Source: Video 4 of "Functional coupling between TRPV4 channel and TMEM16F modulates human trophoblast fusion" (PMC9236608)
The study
The authors use BeWo cells, a human placental choriocarcinoma trophoblast line, to ask how TMEM16F is switched on. TMEM16F is a calcium-activated scramblase that moves phospholipids, including phosphatidylserine (PS), between the two leaflets of the plasma membrane. TRPV4 is a calcium-permeable channel; GSK101 is a drug that opens it.

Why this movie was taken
It shows living TMEM16F-knockout BeWo cells given a low dose of GSK101 (0.2 nM; other experiments use 20 nM), as the counterpart of a wild-type movie. Red is the calcium dye Calbryte (brighter when cytosolic calcium rises). Green is fluorescent annexin V, which binds PS exposed on the outer cell surface. Single panel, confocal, two colours overlaid. The methods give 5 s between images; the printed clock runs from 00:00:00 to 00:10:00 (10 min). The exact moment of drug addition is not marked in the two frames seen. Scale bar 20 µm.

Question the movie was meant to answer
In cells without TMEM16F, does the calcium or annexin V signal change during low-dose GSK101 treatment, and if so when and where?

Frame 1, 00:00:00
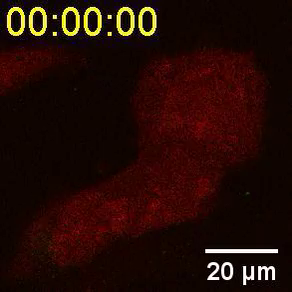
These trophoblast-derived BeWo cells keep phosphatidylserine (PS) almost entirely on the inner leaflet of the plasma membrane, because flippases spend ATP returning it there, while pumps hold cytosolic calcium near 100 nM, far below the millimolar level outside. TRPV4 can break the calcium gradient: when GSK101 opens it, calcium flows in. In normal trophoblasts a sufficient rise would open TMEM16F, which lets lipids run down their gradients and exposes PS, a surface change linked to trophoblast fusion. These cells lack TMEM16F, so the experiment separates the two steps: calcium may still enter, but does PS reach the surface without the scramblase?

The cells now look close to rest. Calbryte is dim throughout the connected group and in the neighbouring cell, as expected for low cytosolic calcium, although this single-wavelength dye gives no absolute concentration. Its slightly brighter patches probably reflect cell thickness or dye held in organelles rather than local calcium signals; one frame cannot decide. Annexin V outlines no cell, so there is no sign of widespread PS exposure. A very faint haze at the group's tapered end and a speck outside the cells are already present, perhaps from debris or a little pre-existing exposed PS, and form the baseline for judging later change.

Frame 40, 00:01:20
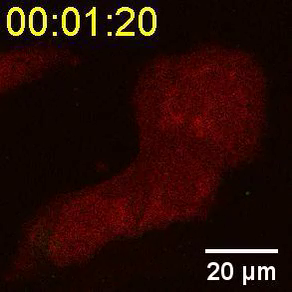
The cells stay close to rest through these 80 seconds. No calcium wave crosses the group, and annexin V still outlines no cell. Calbryte only creeps up in the group, by roughly a tenth, and does not change in the separate neighbouring cell. That creep could be a very small calcium leak, dye still becoming active inside the cells, or a slight focus change. Either GSK101 has not yet reached the cells, or this low dose opens so few TRPV4 channels that calcium pumps in the plasma membrane and ER clear most of the inflow as it arrives. The movie cannot yet separate these.

The brighter Calbryte patches in the large upper part of the group persist in roughly the same place. Local calcium puffs in other cells fade within about a second, so this supports dye held in organelles or thicker cytoplasm, though not decisively. The faint annexin V haze at the tapered end and the speck outside the cells have not spread, consistent with pre-existing material. With no clear calcium rise, the absence of new PS exposure does not yet test whether the scramblase is required.

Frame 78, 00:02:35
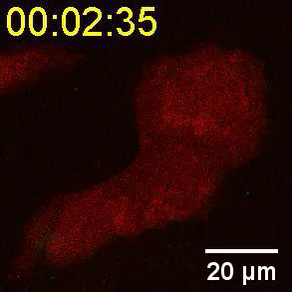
The separate neighbouring cell probably fires the first calcium pulse of the movie while the group stays near rest. Its Calbryte signal is flat until 02:20, nearly doubles above background by 02:25 across its visible part, and has lost more than half of that rise by 02:35. A rise this quick could start with a few TRPV4 channels and be enlarged by ER release before pumps clear it, or it could be spontaneous; a focus change in that cell alone is also possible. A weak, scattered response fits the dose if GSK101 is present: in HeLa cells carrying TRPV4, half-maximal calcium entry needs 3.3 nM [PMC3038856], so 0.2 nM should open only a small share of channels. Smaller rises could go unseen, because Calbryte dyes bind calcium with roughly micromolar affinity and respond weakly near 100 nM.

The brighter dye in the upper part of the group stays in one zone while its small spots shift. That fits slowly moving organelles that hold dye, perhaps beside a nucleus, better than a spreading calcium signal.

Annexin V still marks no cell outline. Its diffuse haze at the tapered end is slightly stronger than at the start but has gained no membrane edge. One pulse of about 10 s says little about the missing scramblase.

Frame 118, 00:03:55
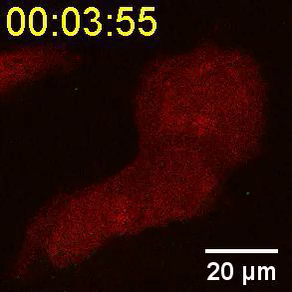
The separate neighbouring cell probably raises its calcium a second time while the connected group stays near rest. Its Calbryte signal is only slightly above its starting level at 03:00, climbs over 15 s to a peak at 03:15 throughout its visible part, and falls quickly by 03:25. It then stops falling: about half of the rise remains through 03:55. The group does not brighten with it, which argues against a change in illumination, although a focus shift in that cell remains possible.

Such a spike could begin with a few TRPV4 channels opening and be amplified by calcium release from the ER, with pumps clearing most of it. The lingering half suggests that some entry continues against the pumps. It could also be spontaneous. Coming about 50 s after the 02:25 pulse, in the same cell only, it fits a dose near threshold, where differences in channel number or store filling decide which cell fires.

Annexin V does not appear on this cell, and the faint haze at the group's tapered end has weakened, so PS exposure is not building. This is only a weak test of the scramblase's role: TMEM16F generally needs high, sustained calcium, so such a brief rise might not expose PS even in wild-type cells.

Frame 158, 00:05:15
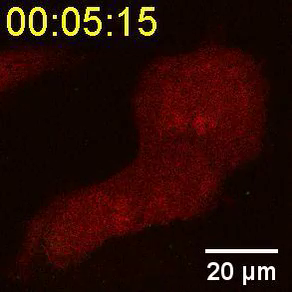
The connected group shows no calcium pulse, but its resting Calbryte signal has been creeping upward. Since the start it has gained about 30% above background in the upper and tapered cells and somewhat less in the middle cell, while the separate cell's low level has hardly changed. A small leak through TRPV4 against the pumps would give such a drift, but so would dye still becoming active or a slow focus change, so it is not yet evidence of a response.

The separate cell has a third, small calcium rise. It drops to its resting level by 04:00, brightens throughout its visible part to a peak at 04:20 to 04:25, and is back near rest by 04:40, where it stays. The group does not share this change, so brief entry or ER release followed by pumping is the likelier reading, although a focus change in that one cell is not excluded.

The bright Calbryte spots in the upper part of the group sharpen but stay together, consistent with dye held in clustered organelles.

Annexin V haze is faintly visible again at the tapered end, within its earlier range and without a membrane outline. It is probably baseline signal, not new PS exposure. Without a strong calcium rise, the cells have still not put the scramblase's absence to a real test.

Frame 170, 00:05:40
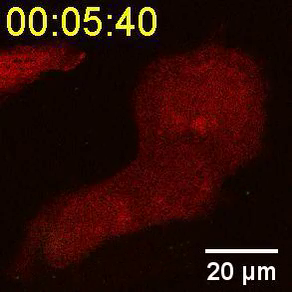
The separate cell now raises its cytosolic calcium more strongly than in its earlier rises. Its Calbryte signal is still low at 05:30. By 05:35 its tip is brighter, with a sharp rim, and by 05:40 the visible cell body is bright too. Calcium may be entering at the thin tip, where a small volume fills quickly, and then recruiting ER release in the body. A local focus change may sharpen the rim, but the brightening of the whole body afterwards makes focus alone less likely.

The connected group stays near rest, except that the upper cell is about a tenth brighter at 05:40 than 5 s before. That is barely beyond its earlier flicker, so it is only a possible start. The separate cell does not visibly touch the group, so calcium has no obvious direct route between them. One cell leading the others again fits a dose near threshold, or spontaneous activity.

Annexin V does not label this cell's edge, so there is no detectable PS exposure. If calcium stays high, this cell could offer the first useful test of the scramblase's absence, but annexin V needs time to bind, so it is too early to judge.

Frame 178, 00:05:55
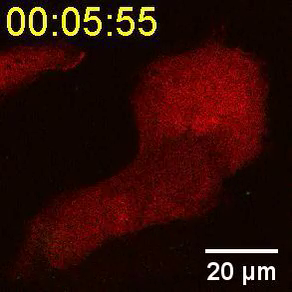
The upper cell of the group now raises its cytosolic calcium, the first clear sign of activity there. Its Calbryte signal edges up from about 05:40 to 05:50, strongest in its centre and toward one flank, then jumps across most of the cell by 05:55, still brightest on the side of the lobe that runs down its neighbour. A slow start followed by a fast, broad rise suggests that calcium entry, perhaps through TRPV4, builds until ER release amplifies it, although spontaneous firing remains possible. The adjoining cells barely change, which argues against an illumination or focus shift.

The rise stops sharply at the border below the clustered bright spots, so this is probably an intact boundary between two cells, with the upper cell extending down one flank of its neighbour. Even if gap junctions link them, they have not passed a detectable calcium rise so far.

The separate cell peaks at 05:40 to 05:45 and is already fading, so its rise looks like a pulse that pumps are clearing rather than the sustained signal I considered. The upper cell begins as that pulse peaks. This could be chance, a shared stimulus, or a messenger released into the medium; one coincidence cannot decide. Annexin V outlines neither cell, but the upper cell's rise is too recent to judge PS exposure.

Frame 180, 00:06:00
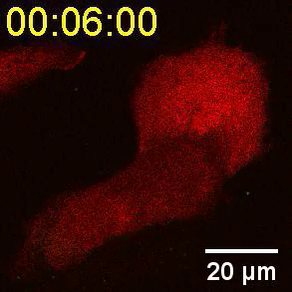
The upper cell's cytosolic calcium is still climbing. Over these 5 s Calbryte brightens further through the whole cell, most in its centre and down the lobe flanking its neighbour, so for now supply outpaces the pumps. The thin process on its far side also shows more clearly. A rise that began gently near 05:40 and has run steeply for the past 10 s is slower than a simple one-off puff and would fit calcium entry through TRPV4 feeding ER release, possibly followed by store-operated entry; without a channel blocker the movie cannot tell these sources apart.

The adjoining cells stay dim right up to the border, which strengthens the case for a closed cell boundary with little calcium passing through any gap junctions. The separate cell keeps fading, so its rise was a pulse. It declines while the upper cell climbs, so the two are not in phase, although their rises began within about 10 s of each other.

Annexin V still outlines no membrane on the upper cell. That is only an early result, since binding can lag behind calcium by tens of seconds or more.

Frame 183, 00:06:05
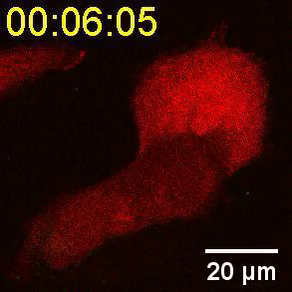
The upper cell's cytosolic calcium is still rising, and no more slowly than before. Calbryte gains about as much in this 5 s as in each of the two intervals before it, and it evens out across the centre and toward the flanks, including a tapered edge that now stands out on the opposite side of its neighbour. The upper cell therefore probably caps that neighbour on both sides. The clustered bright spots blend into the surrounding cytosol, as expected if they hold retained dye and free calcium around them has risen. A steady climb over about 15 s means entry and release still exceed clearance, and the dye is not yet visibly saturating.

The adjoining cell stays dim against an even sharper border, so calcium is still not detectably crossing. The separate cell brightens slightly in body and tip; its decline is thus less steady than I described, but a small focus shift could explain this.

Annexin V outlines no membrane on the upper cell, and the tapered-end haze stays within its earlier range. It is still too early to call this absence of PS exposure an effect of losing TMEM16F.

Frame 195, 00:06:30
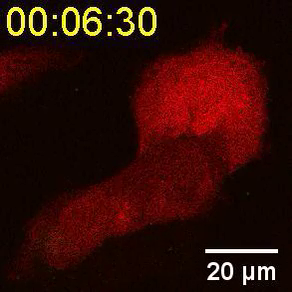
The upper cell has passed from rising calcium into a high plateau and then into decline. Its Calbryte signal peaks near 06:10, holds through about 06:20, then loses about a quarter of its rise by 06:30 while staying far above rest. Some 35 s of elevation outlasts a single burst of ER release that pumps clear quickly, so continued entry, through TRPV4 or store-operated channels, probably balanced much of the pumping. The decline could reflect pumps catching up, ER release ending or channels closing. In HeLa cells carrying TRPV4, GSK101 desensitises the channel over minutes without needing calcium [PMC3038856], which seems slow for this change.

The adjoining cells remain dim, so the plateau still has not spread across the border. The separate cell drops close to its resting level by 06:20 to 06:25, confirming a pulse of under a minute.

Annexin V still outlines no part of the upper cell, and the tapered-end haze has not clearly grown. This is now a better test of losing TMEM16F than the brief pulses, but scramblase activation and annexin V binding can take minutes, so the absence remains provisional.

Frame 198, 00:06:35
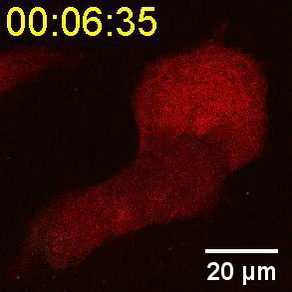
The upper cell now clears calcium quickly, ending the plateau. Within this 5 s step Calbryte drops across the whole cell at once, including the lobe flanking its neighbour, though it stays above the adjoining cells. Pumps in the ER and plasma membrane are probably now outrunning a supply that has fallen, as TRPV4 closes or ER release shuts off. A fall this abrupt suits a loss of supply better than the slow catching-up by pumps I offered earlier. The adjoining cells dim slightly too, so a small focus shift may contribute, but their change is much smaller.

The clustered spots by the border stand out again as the surrounding cytosol dims, which supports dye held in organelles.

Annexin V outlines no membrane on the upper cell, so roughly 40 s of raised calcium has brought no detectable PS exposure. That fits the loss of TMEM16F, but delayed binding, or calcium too brief to drive scrambling even in wild-type cells, remains possible.

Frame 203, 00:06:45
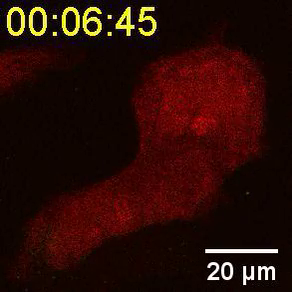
The upper cell has now cleared most of its calcium load, completing a pulse of roughly 50 s. Calbryte falls a little by 06:40, then more steeply by 06:45, across the cell body and flanking lobe together, until the border with its dim neighbour almost disappears. A decline this general suits pumps in the ER and plasma membrane working on a reduced supply. The clustered spots stay bright as the cytosol around them dims, further support for dye held in organelles.

The tapered end brightens modestly at 06:40, with an edge against the middle cell, and partly fades by 06:45. It is probably a third cell, but so small and brief a change could be a focus shift, so I would not call it a calcium response yet.

Annexin V still outlines no membrane on the upper cell, and the faint tapered-end haze stays within its earlier range. The pulse has therefore produced no detectable PS exposure, though late binding remains possible.

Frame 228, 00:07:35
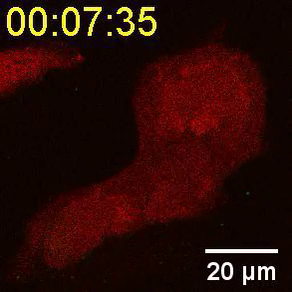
The separate cell raises its cytosolic calcium again, while the group stays near rest. Its Calbryte signal is low through 07:25, then bright through the visible body and tip by 07:35. Coming almost two minutes after the 05:40 pulse, and after smaller rises at about 02:25, 03:15 and 04:20, it suggests repetitive but irregular firing: the ER probably refills between pulses, and a small steady entry, perhaps through TRPV4, brings it back to release threshold. Spontaneous oscillation would look the same. The dark dots in the body are probably organelles that exclude dye, revealed as the surrounding cytosol brightens.

The upper cell does not fire again, but it settles about a fifth above the level it held before its pulse, while the middle and tapered cells have hardly changed since then. A little extra calcium may therefore remain in its cytosol, as if entry or pumping has not fully returned to its earlier balance.

Annexin V still outlines no membrane on the upper cell, nearly two minutes after its rise began. That weakens the delayed-binding explanation, although only a matched wild-type pulse could show that TMEM16F loss is the cause.

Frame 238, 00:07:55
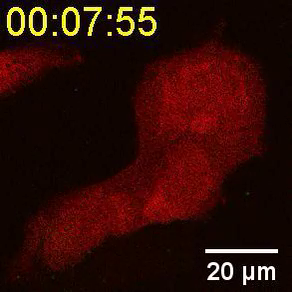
The middle cell now raises its cytosolic calcium, its first clear response. Its Calbryte signal is low through 07:50, then jumps by 07:55 across an oval reaching from the clustered-spot border to the tapered cell, brightest near that cell. A rise this broad within one 5 s interval suggests ER release amplifying a small entry, perhaps through TRPV4, though spontaneous firing would look similar. The dim strip along one flank stays dark, so it probably belongs to another cell or is thin cytoplasm.

The upper cell brightens modestly at the same time. That could be a little calcium or IP3 crossing gap junctions, a second response of its own, or a focus change. The middle cell fires two minutes after the upper cell's pulse, too late for a simple wave passed between them.

The separate cell's signal falls by 07:45, then partly recovers, so calcium there is not fully settled. Annexin V outlines no membrane, including on the upper cell, but the middle cell's rise is too new to test PS exposure.

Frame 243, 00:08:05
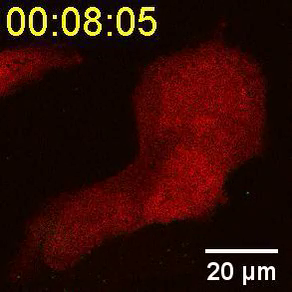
The middle cell's cytosolic calcium is still rising, about 10 s into its response. Its Calbryte signal changes little by 08:00, then strengthens across the whole oval by 08:05, most clearly toward the border with the upper cell, so the cell evens out from its earlier bright edge near the tapered cell. Supply, probably entry plus ER release, therefore still exceeds pumping. The slower second step resembles the upper cell's earlier climb more than a brief puff.

The upper cell stays modestly raised but does not launch another large pulse, and the tapered cell dims slightly, so calcium is not visibly spreading outward from the middle cell. The clustered spots blur at 08:05, so a small focus shift may contribute, although it would not easily brighten one cell while its neighbour dims. The separate cell remains elevated, its dye-excluding organelles still visible.

Annexin V outlines no membrane. For the middle cell this is too early to be informative, and the faint tapered-end haze remains within its earlier range.

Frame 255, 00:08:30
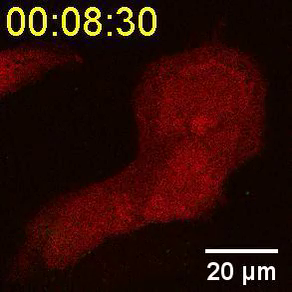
The middle cell's calcium pulse peaks and begins to clear. Calbryte is strongest around 08:10 to 08:15, weakens by 08:20, and drops across the whole oval by 08:30, when about half of the rise has gone. As in the upper cell, pumps in the ER and plasma membrane probably take over once entry through TRPV4 or ER release falls. A rounded zone about 10 µm wide near the upper cell's border is among the brightest parts at the peak and stays discernible as the cell fades. It may be the nucleus, where calcium enters through nuclear pores, though thicker cytoplasm is possible.

The upper cell's modest elevation declines alongside, and its clustered spots stand out again, so a focus shift may contribute. The tapered cell brightens slightly, too little to call a response. The separate cell brightens briefly at 08:15, including its tip, then falls back but remains raised, so its 07:35 response continues as an uneven elevation rather than one clean pulse.

Annexin V outlines no membrane on the middle cell: another calcium rise without detectable PS exposure, though late binding remains possible.

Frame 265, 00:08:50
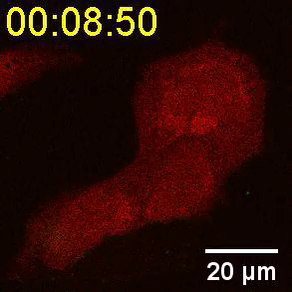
The middle cell clears most of the rest of its calcium pulse and returns close to rest. Its Calbryte signal falls most by 08:40, then changes little, so pumps in the ER and plasma membrane have probably caught up with the remaining entry. The whole response lasted under a minute, much like the upper cell's. As the signal evens out, the rounded 10 µm zone loses its outline within a larger smooth-edged oval, so calling that zone the nucleus now looks less secure; a focus shift could also hide it.

The upper cell does not fire again. Its clustered spots stand out in two groups while the cytosol around them is dim, again fitting dye-holding organelles. The separate cell loses signal in body and tip together and comes close to its resting level, so pumps appear to be ending the long elevation that began at 07:35. The tapered cell shows no clear response.

Annexin V outlines no membrane, about three minutes after the upper cell's rise began and nearly one after the middle cell's. Late binding is now less likely for the upper cell, but whether such short pulses would drive scrambling with TMEM16F present remains unanswered here.

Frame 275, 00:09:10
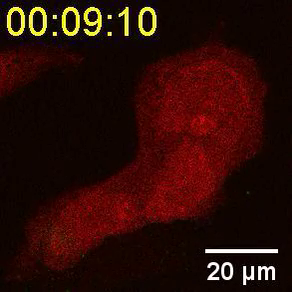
The middle cell lets its cytosolic calcium creep up again, about 75 s after its first pulse began. Its Calbryte signal starts near rest at 08:50 and strengthens in small steps to 09:10, from the upper cell's border toward the tapered cell, reaching about 40% of the first pulse's height. It lacks the sudden jump that opened that pulse. A slow ramp would fit a small entry, perhaps through TRPV4, gaining on the pumps while the ER refills, and could precede another release. The upper cell's signal stays level throughout, so a focus shift is unlikely to supply most of the rise, even though its clustered spots lose definition.

The upper cell shows no new pulse. The separate cell stays near its resting level, so pumps appear to have finished its clearance.

Annexin V still outlines no membrane, and the tapered-end haze is only marginally clearer, within its earlier range. After the earlier pulses in both larger cells, PS exposure remains undetected.

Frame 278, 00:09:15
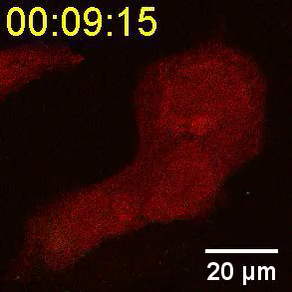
The middle cell's slow calcium ramp ends without becoming a large pulse. Its Calbryte signal loses most of the gain across the oval within these 5 s. The upper and tapered cells dim slightly too, so a small focus shift may contribute, but the middle cell falls much more. Pumps have therefore probably overtaken a small entry or a brief ER release, making this a second, weaker response.

The separate cell starts another rise. Its body and especially its thin tip brighten together after nearly half a minute near rest, less than two minutes after its 07:35 rise, which would fit ER stores refilling and reaching release threshold again. Its tip also sharpens, so a focus change in that cell may add to it; one interval cannot separate them. The opposite direction of change in the two cells argues against a change in illumination.

The upper cell does not fire. Annexin V still outlines no membrane, and the tapered-end haze is unchanged within its range, so PS exposure remains undetected.

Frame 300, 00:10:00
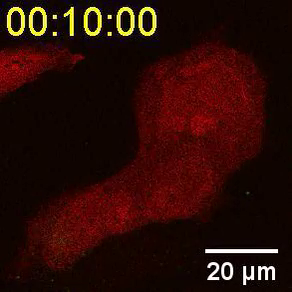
The separate cell carries its new calcium rise to a peak and then starts another, while the group stays near rest. Calbryte builds through the body and most strongly at the tip until about 09:35, partly falls by 09:45 to 09:55 without reaching rest, then jumps again by 10:00, this time mainly in the body. With the rises at 02:25, 03:15, 04:20, 05:40 and 07:35, this is repeated firing at irregular gaps, from about 25 s to two minutes. A small entry, perhaps through TRPV4, acting on an ER that is only partly refilled could give such uneven timing, and spontaneous oscillation could too. The tip leads in one rise and the body in the next, so calcium need not always start at the tip.

The middle cell returns close to rest after its weak second response, and the upper cell has no new one, so the cells still act largely independently.

Annexin V outlines no membrane about four minutes after the upper cell's rise began and two after the middle cell's. Calcium pulses therefore occur without detectable PS exposure. That is expected without TMEM16F, but it is not proof: in the companion wild-type movie at the same dose, one cell's longer single calcium rise also passes without annexin V outlining it.

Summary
BeWo cells keep PS on the inner leaflet of the plasma membrane and hold cytosolic calcium low. GSK101 opens TRPV4, calcium enters, and in cells with TMEM16F a sufficient rise would let PS reach the surface. Here that last step is missing.

For the first five minutes the group fires no pulse, though its resting Calbryte signal creeps up by about 20–30%, which could be a small leak, dye loading or focus. The separate cell is active earlier, with smaller rises at about 02:25, 03:15 and 04:20. It then rises more strongly at 05:40–05:45, stays unevenly raised from 07:35 to about 08:40, peaks again at 09:35 and rises once more at 10:00. The upper cell begins rising at about 05:40–05:45, plateaus at 06:10–06:20, has mostly cleared by 06:45, and settles about a fifth above its earlier level. The middle cell jumps at 07:55, peaks at 08:10–08:15, mostly clears by 08:40, and makes a weaker second rise that ends after 09:10; the tapered cell shows no clear response. Each large rise fills most of one cell and largely stops at its border. Channel entry amplified by ER release, then cleared by pumps, would explain these pulses, but the movie does not identify the calcium source. Annexin V outlines no cell at any time.

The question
The movie answers what it was meant to ask fairly clearly: calcium changes, annexin V does not detectably. Calcium rises as separate, transient pulses in individual cells, best seen in the separate cell at 05:40, the upper cell at 06:10 and the middle cell at 08:10. The diffuse annexin V haze at the tapered end fluctuates, weakest near 03:55, and ends within the range it had already reached by 02:30, with no membrane outline.

It answers the cause only partly. Without the drug-addition time or an untreated control, the pulses cannot be assigned to GSK101. Nor can the absent PS exposure be assigned to TMEM16F loss at this dose. In the wild-type movie at 0.2 nM, one cell raises calcium for well over a minute, peaking near 04:10, and annexin V does not outline it either; only bright spots on its basal process, present from the start, slowly strengthen. The scramblase's effect shows in the 20 nM movies: wild-type cells with sustained high calcium bleb and gain strong annexin V at their edges within minutes, while the knockout cell holds high calcium without comparable labelling. Short, weak pulses may therefore be too little to drive detectable scrambling in either genotype. Each movie shows only a few cells.

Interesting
First, touching cells fire two minutes apart, with a sharp calcium border from 06:00 to 06:35. Gap junctions may be few or closed, or calcium may be buffered before crossing. Yet the upper cell begins just as the separate, untouching cell peaks, which may be chance or a shared or released signal. I am confident of the sharp border, less so of the reasons. Dye transfer between cells, with and without a gap-junction blocker, and an ATP-degrading enzyme in the medium would test these ideas.

Second, the separate cell fires repeatedly but irregularly, with gaps from about 25 s to two minutes, and its later rises tend to be larger and longer. Entry could be gradually loading its ER, or the cell may oscillate spontaneously; focus changes in that cell are not excluded. Longer focus-locked recordings with a ratiometric dye, TRPV4 block, and store depletion by thapsigargin would separate entry from release.

Third, the upper cell's pulse holds a plateau, starts to fall by 06:25 and drops most steeply between 06:30 and 06:35. Supply may shut off suddenly. In HeLa cells carrying TRPV4, GSK101 desensitises the channel over minutes (PMC3038856), which seems slow for this, so the end of ER release may be likelier. I am moderately sure of the steep fall but unsure of the mechanism. Removing external calcium or blocking TRPV4 during the plateau, with faster imaging, would show whether entry sustains it.

